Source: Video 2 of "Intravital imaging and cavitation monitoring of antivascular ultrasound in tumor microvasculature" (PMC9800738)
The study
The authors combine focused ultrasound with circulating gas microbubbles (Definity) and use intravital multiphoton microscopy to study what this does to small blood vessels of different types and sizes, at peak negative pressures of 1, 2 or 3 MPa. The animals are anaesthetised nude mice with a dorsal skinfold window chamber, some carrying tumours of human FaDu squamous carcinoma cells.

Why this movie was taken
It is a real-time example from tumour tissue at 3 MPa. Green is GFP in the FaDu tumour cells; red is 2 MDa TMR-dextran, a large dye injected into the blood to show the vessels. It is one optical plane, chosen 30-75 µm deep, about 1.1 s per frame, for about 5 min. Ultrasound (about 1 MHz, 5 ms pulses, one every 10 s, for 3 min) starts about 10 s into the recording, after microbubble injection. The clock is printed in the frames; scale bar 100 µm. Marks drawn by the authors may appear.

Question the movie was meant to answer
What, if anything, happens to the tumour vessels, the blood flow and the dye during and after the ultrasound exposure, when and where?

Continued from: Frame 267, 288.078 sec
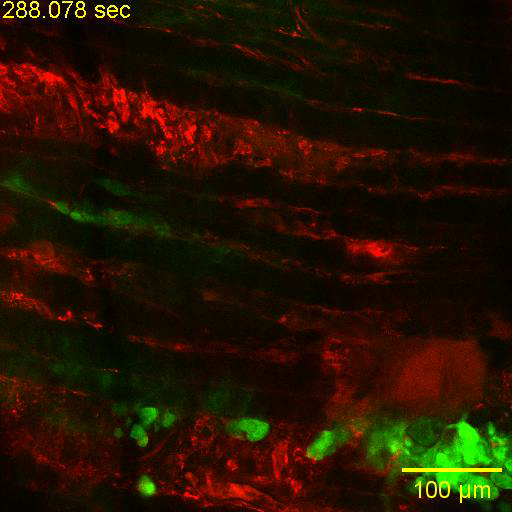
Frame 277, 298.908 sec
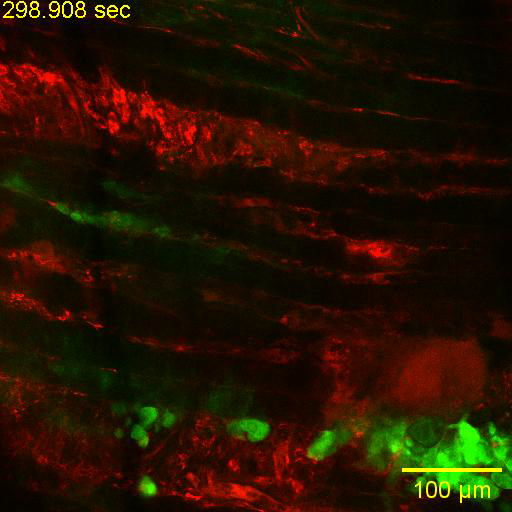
The tumour tissue has essentially come to rest, and the injured region shows no recovery about 110 s after ultrasound should have ended. FaDu cells at the far end and in the main cluster hold their positions and shapes to within a few micrometres, so the slow creep has almost stopped, as expected of passive settling.

The dextran pool neither advances, clears nor noticeably brightens, and its faint internal line persists. That fits dye held with little exchange, whether in a distorted vessel or a sealed-off bleed; ten seconds is too short to exclude very slow seepage. The strand beside it stops gaining contrast, which weakens the case for active delayed leakage.

The upper dextran band keeps its pattern, with no sign of passing cells, but it may be dye held among fibres. The compact dextran spot above the pool changes its internal pattern slightly, probably through residual depth drift.

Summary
Before ultrasound, dextran-marked plasma filled smooth vessels between GFP-marked FaDu cords, and streaks that changed with every scan showed flowing red cells. Pulsed ultrasound drives microbubbles to expand and collapse, which loads vessel walls. Vessels and flow looked intact at 20.6 s, with no response to a pulse expected near 10-12 s. Jerks at 21.7, 31.4 and about 41 s matched the pulse interval, and the tissue recoiled after each. After the first jerk the wide upper channel of the fork lost its smooth lumen and streaks, and by 25-30 s its mottled pattern had frozen. The trunk lost its streaks at the next jerk. At 41.2 s dextran signal in the trunk region rose by more than half within one scan and passed the trunk's rounded end. It formed a pool about 100 µm across, which persisted to the end without growth or washout. Later jerks were small and intermittent (about 132, 142 and 171 s), while slow creep continued beyond the expected end of ultrasound (about 190 s) and nearly stopped by 299 s.

Comparing the first and last frames, most smooth lumens have disappeared, while dextran has brightened by about half in the upper tissue and has doubled along the lower margin. Leakage probably contributes, but focal drift does too, because FaDu cells also change in section.

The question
The movie answers much of it. Flow stops in a sequence: the wide channel within about 5-9 s of the jerk at 21.7 s (frozen pattern at 24.9-30.3 s), and the trunk between about 31 and 42 s. No flow returns about 110 s after ultrasound. The clearest disruption is abrupt dextran redistribution at the trunk near the fourth pulse (41.154 s), followed by a persistent pool (to 298.908 s). Rupture or strong leakage is likely but unproven, since the plane also changed. In a chick membrane model, microbubbles forced through vessel walls left holes that leaked red cells, more often as pressure rose from 1 to 3 MPa (PMC10945333). A second possible leak is the haze beyond an oblique branch, which appears at 21.660 s and fades only partly. Constriction is unresolved: apparent narrowing of the lower channel at 24.9 to 30.3 s reversed at 31.4 s as the tissue moved. Spasm, clotting and packed cells could each stop flow, and nothing here separates them.

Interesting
1. The tissue jerks on the pulse rhythm but skips many pulses. At 31 s it shortens, by up to about 36 µm near the trunk; at 171 s it moves 5-7 µm the other way, almost as a block. A companion recording at 1 MPa shows no such jerks, so pressure-dependent bubble activity is a plausible trigger. Muscle may twitch, or collapsing bubbles may push the tissue; ultrasound alone did not excite an isolated nerve in one study (PMC8828880). Compare pulses without microbubbles, and with neuromuscular block or calcium imaging.

2. A sharp, round, dye-free body about 13 µm wide appears inside the dextran at 41.154 s, shrinks to a small spot within a second and is gone by the next scan. It could be gas from merged microbubbles, which might block flow or injure the wall, or a cell leaving the plane. Confidence is low. Labelled microbubble shells, high-speed imaging and passive cavitation recording would test this.

3. The pool stays rounded, with an internal band from about 86 s that fades but leaves a faint line. Dye may be confined in a distorted vessel or a bleed sealed by packed cells or clot. Confinement is fairly secure; its cause is not. Image volumes with endothelial, platelet and fibrin labels, then inject a second dye to test exchange.

